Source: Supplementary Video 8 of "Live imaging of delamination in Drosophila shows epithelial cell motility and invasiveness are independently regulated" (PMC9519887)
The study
The authors film border cells, a group of cells that arises in the follicle-cell layer at the anterior end of the Drosophila egg chamber, in cultured egg chambers. They compare wild type with several genetic conditions to ask what epithelial cells need in order to leave their layer (delaminate).

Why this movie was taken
It shows the guidance-deficient condition, in which dominant-negative forms of two guidance receptors, PVR and EGFR, are expressed in border cells. Cells are marked with GFP (slbo-gal4, UAS-10×GFP); nuclei appear as dark areas without GFP. The medium contained the dye FM4-64. Two panels show the same field: magenta/white above, greyscale below. The channels are not labelled; the lower panel is probably GFP, and whether each panel is a projection or a single slice is not stated. Anterior is left. Confocal stacks (sections 2.5 µm apart) were taken every 2 min; the printed clock runs from 0 to 60 min. No scale bar is visible.

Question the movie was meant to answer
When guidance receptor signalling is blocked, how do the border cells, their extensions and the cluster as a whole behave over time relative to the follicle-cell layer?

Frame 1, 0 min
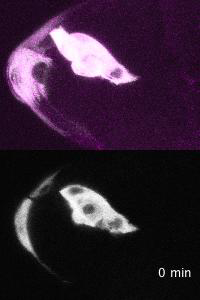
The border cells arise in the follicular epithelium at the anterior tip of the egg chamber. From earlier work, two polar cells secrete Unpaired, and JAK/STAT signalling in their neighbours switches on slbo and makes them motile. The group, typically six to eight border cells around the polar cells, then pushes between the germline nurse cells, gripping them through E-cadherin. PVR and EGFR normally read ligands from the oocyte and bias Rac-driven protrusion toward the posterior. Here dominant-negative receptors weaken that steering, which asks whether the cells can still extend, invade and let go of their layer without it.

The border cells already lie largely inside the nurse-cell territory, which is unlabelled and dark, so inward movement began before filming. They remain a cohesive, elongated group, with at least three nuclei visible as GFP-poor areas, and the innermost cell tapers into a short point directed inward and posteriorly. Its rear decides whether it has delaminated: in the upper view a blunt anterior end reaches the follicle layer, whereas the lower view shows a gap. If the upper view spans more depth, the cluster is probably still tethered outside the lower plane, although overlap could mimic contact. The GFP-positive follicle cells at the tip form a thin curved sheet.

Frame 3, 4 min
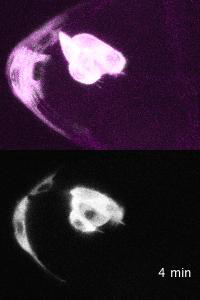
The innermost border cell withdraws its extension and is pulled back against its neighbours, so the group shortens into a compact cluster. The withdrawal has two phases: by 2 min the cell's base narrows and its point blunts while its reach barely changes, then by 4 min the whole front draws in, leaving short spikes that could be retraction fibres or new filopodia. Both views show the shortening, so a focus shift alone is unlikely. Rac-driven actin growth probably falls while actomyosin contracts and adhesion to the nurse cells gives way. In wild type, receptor signalling and E-cadherin tension help sustain a leading protrusion; weak support may explain this loss, though normal protrusions also turn over.

The rear follows inward slightly and tapers from a blunt end to a point that still meets or overlaps the follicle layer in the upper view. The attachment is probably being stretched or reduced, but the frames do not show clean release. Retracting the front has not drawn the cluster body back into the epithelium.

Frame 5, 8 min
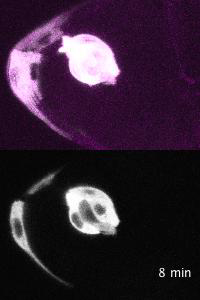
The border cells finish withdrawing their front by 6 min and gather into a rounded cluster, then push out again by 8 min, so blocking the guidance receptors has not abolished protrusion. Contractile tension and cell-cell adhesion probably round up the group once the front loses its hold. The new extensions are two short, blunt lobes on the inward side, possibly a fresh round of Rac-driven actin growth. With PVR and EGFR weakened, such lobes may lack the support needed to lengthen and grip the nurse cells, but they are too young to judge.

At the rear, the tapered point becomes a short, forked end that still meets or overlaps the follicle layer in the upper view. The tether may be remodelling, with no clear release, and the cluster body gains little ground.

Within the cluster, the elongated dim area may be a polar cell with low slbo-driven GFP rather than a nucleus, since a darker nucleus lay inside dim cytoplasm there at 4 min.

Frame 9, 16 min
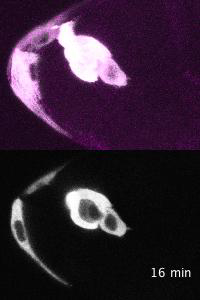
The border cells now extend at both ends, so the group lengthens while its main body stays almost in place. On the inward side, the bright pointed lobe is gone by 10 min and the dimmer one fills out. A nucleus appears in it by 12 min, so this lobe is a whole border cell moving to the front, which then tapers to a fine spike by 16 min. The leading cell has probably changed, and weakened PVR/EGFR signalling still permits Rac-driven extension.

At the rear, the forked end becomes a slim finger by 12 min, then a thick stalk splayed against the follicle layer. Because the body has not advanced, active protrusion or spreading fits better than the tether thinning I suggested earlier. In wild type, a dominant front restrains rear protrusions; that restraint may be weak here. Release remains unproven.

The central dim area widens and holds a darker nucleus, supporting low-GFP polar cells. Nuclei leaving this plane suggest that cells are rearranging or the cluster is rolling.

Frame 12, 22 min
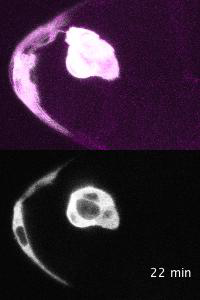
The border cells draw in at both ends, and the cluster all but lets go of the follicle layer. Its rear stalk stays broadly attached through 20 min while shortening and thickening. A dim patch, probably a nucleus, suggests that much of a border cell occupies it. By 22 min only a fine thread bridges the gap in the upper view. That abrupt change fits an adhesive contact peeling away and leaving a retraction fibre or membrane tether, and makes the earlier contact less likely to have been mere overlap.

The leading cell starts retreating by 20 min, before the rear parts, and its nucleus is folded back against the cluster by 22 min. A forward tug therefore seems an unlikely trigger; actomyosin contraction and cohesion around the polar cells probably retracted the rear. Weak PVR/EGFR signalling has not prevented near-detachment, but the front has again failed to persist. A nucleus emerging beside the central dim area points to continued reshuffling or rolling.

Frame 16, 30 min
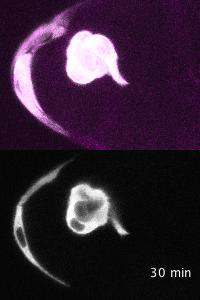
The border cells now appear to let go of the follicle layer, and only afterwards build a new front. The last thread is gone by 24 min, leaving a small nub that rounds off by 26 min, and a dark gap remains in both views through 30 min. The adhesive link has probably broken or peeled off and the rear cortex recoiled, though a very thin tether could escape detection. The old leading lobe is still shrinking at this point, so a strong forward pull was probably not needed for release.

A border cell then extends a short spike by 28 min and a long process with a flared tip by 30 min, consistent with rapid Rac-driven actin growth despite weakened PVR/EGFR signalling. Its base is dim in the lower view but bright in the upper, so it probably arises at another depth. The body does not advance: neither release nor this young protrusion has yet produced net migration. A nucleus growing clearer near the rear, while another fades, fits continued rolling or rearrangement.

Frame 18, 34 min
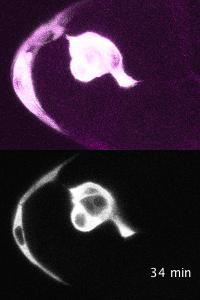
The border cells now gain a little ground behind a front that is only about six minutes old. The leading process thickens and its flared end broadens by 32 min, then the cluster body shifts posteriorly by about a tenth of its width by 34 min, while the follicle layer stays put. This order fits actin growth followed by adhesion and traction on the nurse cells, so weak PVR/EGFR signalling does not preclude some forward pull. A dark patch near the process base in the upper view is probably the leading cell's nucleus, still inside the cluster.

The rear sharpens into a point by 32 min, and by 34 min a faint thread extends from it and nearly meets the follicle layer. A tether too thin to detect could have survived my earlier release, but the gap looked empty in both views up to 32 min, whereas a thread as fine as the one at 22 min had been visible. The point also appears before the body moves. The border cells are therefore more likely reaching back toward the layer with a new rear protrusion.

The central dim area now looks divided in two, as expected for paired polar cells.

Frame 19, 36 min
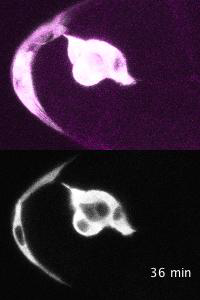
The border cells pull their body toward an anchored front while the rear is linked to the follicle layer again. The tip of the leading process stays almost in place as the body shifts a little further inward, so the gap between them closes and the process becomes a short, thick wedge. The leading cell's nucleus, seen only in the upper view at 34 min, now sits at the wedge's base in both views. Probably the tip grips the nurse cells while actomyosin draws the cell and its neighbours up behind it, so weakened PVR/EGFR signalling still permits brief traction.

At the rear, the faint thread becomes a brighter, straight strand from a cone-shaped base, meeting or overlapping the follicle layer in the upper view while the lower view still shows a gap. The strand's tip moves anteriorly as the body moves the other way, so the cells are probably growing a protrusion back toward the layer, and the earlier release looks reversed rather than incomplete. A hidden tether under tension could also pull out such a cone, and it may contribute, but it does not explain the empty gap before the strand appeared.

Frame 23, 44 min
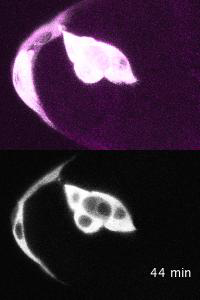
The border cells settle into a tug-of-war: one cell fills out toward the follicle layer while another holds the inner front, and the group stretches between them with almost no net advance. The rear strand thickens into a cone by 40 min, and a nucleus appears faintly inside it at 42 min and clearly by 44 min, so a border cell body now occupies this end. A passive tether under tension should thin, so this weakens the hidden-tether idea and favours active spreading, though rolling could also bring that nucleus into view.

The cone still meets or overlaps the epithelium in the upper view. A bright patch on the follicle layer at 42 min and a speck in the lower-view gap at 44 min may be parts of a fine adhesive foot.

The front tip stays put as its wedge broadens around its nucleus. Weak PVR/EGFR signalling probably lets both ends grip, cancelling traction. Two nuclei in the dim centre now strongly support paired polar cells.

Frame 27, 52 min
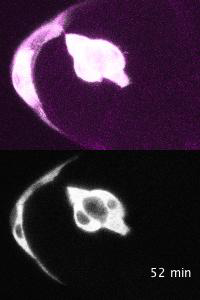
The border cells lose their inner front again, and letting go does not send the cluster back toward the epithelium. Most of the retreat comes by 46 min, when the wedge blunts into a ragged edge with small points, as expected if actomyosin contraction pulls the cortex away from scattered adhesions. The leading cell's nucleus moves back against the polar cells. By 50 min the edge has smoothed, and by 52 min a stubby, square-ended extension grows from one corner, offset from that nucleus, so the same cell has re-aimed or a neighbour has taken over.

The cluster body barely moves, which weakens my tug-of-war reading: a strong rear pull should have drawn it anteriorly. Adhesion to, or confinement by, the nurse cells probably holds it. The rear cone draws in only slightly, its nucleus fades by 48 min, and in the upper view it meets the follicle layer only at a narrow point or thread, so detachment remains uncertain. Weak PVR/EGFR signalling again permits protrusion without persistence or net advance.

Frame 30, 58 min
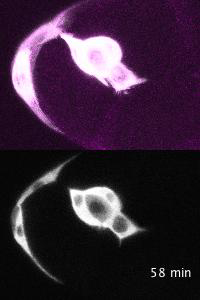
A neighbouring border cell takes over the front while the rear lets go and then reaches back to the follicle layer. A nucleus appears in the inner extension by 54 min and lies outside the cluster body by 56 min, while the former leader's nucleus is still visible beside the polar cells at 58 min. This favours the handover I left open. The new leader stays joined by a broad neck and splays into two sharp corners, one drawn into a long spike. A change of leader need not reflect weak guidance: in the wild-type movie a second cell also takes over the front. In other work, blocking EGFR alone raised protrusive Rac activity and protrusion number, whereas blocking PVR alone reduced protrusions (PMC9556596), so the effect of blocking both cannot be read from this one event.

By 54 min the rear cone has drawn in to a small point and a dark gap separates it from the layer in both views, as at 24 min. A fine thread then points across the wider gap in the upper view at 56 min, and by 58 min it has become a tapered process with a splayed tip meeting or overlapping the layer. Because no bridge was visible at 54 min, the thread is probably the first stage of active regrowth, though a remnant too thin to see could have guided it. A nucleus now sits near its base, possibly the one that slid along the cluster's side. The body gains no clear ground, so letting go is again reversible and does not by itself yield migration.

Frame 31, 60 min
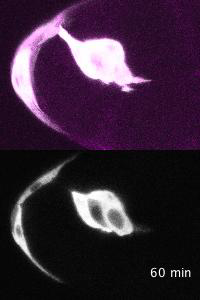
The border cells collapse their new front in two minutes: the leader folds back into the cluster, its neck disappears, and its nucleus now lies beside the polar cells. Its broad edge becomes blunt, but the long spike keeps its reach, faint in the lower view, and a ragged remnant persists beside it in the upper. These are probably retraction fibres or filopodia still holding the nurse cells while actomyosin pulls in the cell behind them. The body edges inward by less than a tenth of its width, so some traction may accompany the retraction, though rolling could contribute: the rear nucleus fades and the polar-cell area narrows.

The rear process becomes a longer, thinner strand that still meets or overlaps the follicle layer in the upper view. Inward movement probably stretches it, while its slightly more anterior tip suggests continued extension.

Across the hour, weakened PVR/EGFR signalling leaves protrusion and contraction intact, but fronts do not last. The body makes no net advance in the first half hour and ends only about a fifth to a quarter of its width further in, a gain made mostly at 32-38 min behind the longest-held front. The rear visibly lets go twice, around 24-32 min and at 54 min, and each time a process returns to the layer, so the cells can separate but do not yet stay apart.

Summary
Border cells use Rac-driven actin growth to extend, E-cadherin to grip nurse cells and actomyosin to retract or pull; PVR and EGFR normally bias this machinery posteriorly. Here those receptors are weakened, and the cluster, already largely among the nurse cells at 0 min, cycles through protrusion and collapse. The first front retracts by 4-6 min. A border cell body fills a second front by 16 min but folds back by 22 min. A third process forms by 30 min, and the body edges inward behind it at 32-38 min, but this front is lost from 46 min. The final leader, a neighbouring cell, collapses at 60 min, leaving a spike. At the rear, a stalk thins to a thread at 22 min and lets go, leaving a dark gap in both views at 24-32 min. A process restores contact or overlap by 36 min, lets go again at 54 min and returns by 58 min. The cells stay cohesive around a low-GFP centre, probably the polar cells.

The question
Border cells with blocked guidance signalling still extend between nurse cells (16, 34, 44 and 60 min), so strong PVR/EGFR signalling is not needed for protrusion. It also seems not to be needed for letting go: no bridge is visible at 24-32 or 54 min, although the fine thread at 22 min was. The authors' caption says these cells delaminated successfully. In this hour the separation is not lasting, because processes return to the layer (36 and 58 min), and the lower view alone cannot show whether they truly touch. The fronts last roughly 6-16 min, and the body advances only a fifth to a quarter of its width. In the wild-type movie (Video 1) an inward extension persists through two hours, though a second cell takes it over at about 60 min, and the cluster leaves after about 90 min and moves well away. A second guidance-deficient chamber (Video 7) also makes short-lived fronts, and the authors' caption calls them shorter and less persistent than wild-type ones. So guidance seems to matter more for holding a front than for making one or for release. These are single chambers, and receptor blockade may be incomplete.

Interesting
Successive inner fronts reach nearly the same place, although different cells appear to lead (0, 16, 34, 44 min). When frames are averaged, the membrane dye shows a faint boundary, probably between two nurse cells, running from the side of the chamber toward this site. Nurse-cell junctions may therefore offer an easy path independent of these receptors. I am confident of the repeated site, less of the cause. Brighter nurse-cell membrane labelling and mapping tips in 3D across many chambers would test it.

Rear processes repeatedly return to one region of the follicle layer after a gap has opened (36, 58 min). This could reflect a persistent adhesive site that new protrusions find again, or a tether too thin to see that guides regrowth; the empty gaps favour the first. My confidence is moderate, because depth overlap could mimic contact. Finer z-sections with membrane and E-cadherin labels, then laser-cutting the regrown strand, would separate these ideas.

Border cell nuclei move between the cluster's ends and its body while the low-GFP pair stays central (16, 34, 44 min). Weak guidance need not be the cause: wild-type border cells jiggle before leaving, and in migrating wild-type clusters the cells rotate or slide along the polar cells and exchange neighbours (PMC5382290). I am fairly sure of rearrangement, not its mode or whether blocking the receptors increases it. Tracking labelled nuclei in 3D, with a polar-cell marker, in control and receptor-blocked clusters would tell.

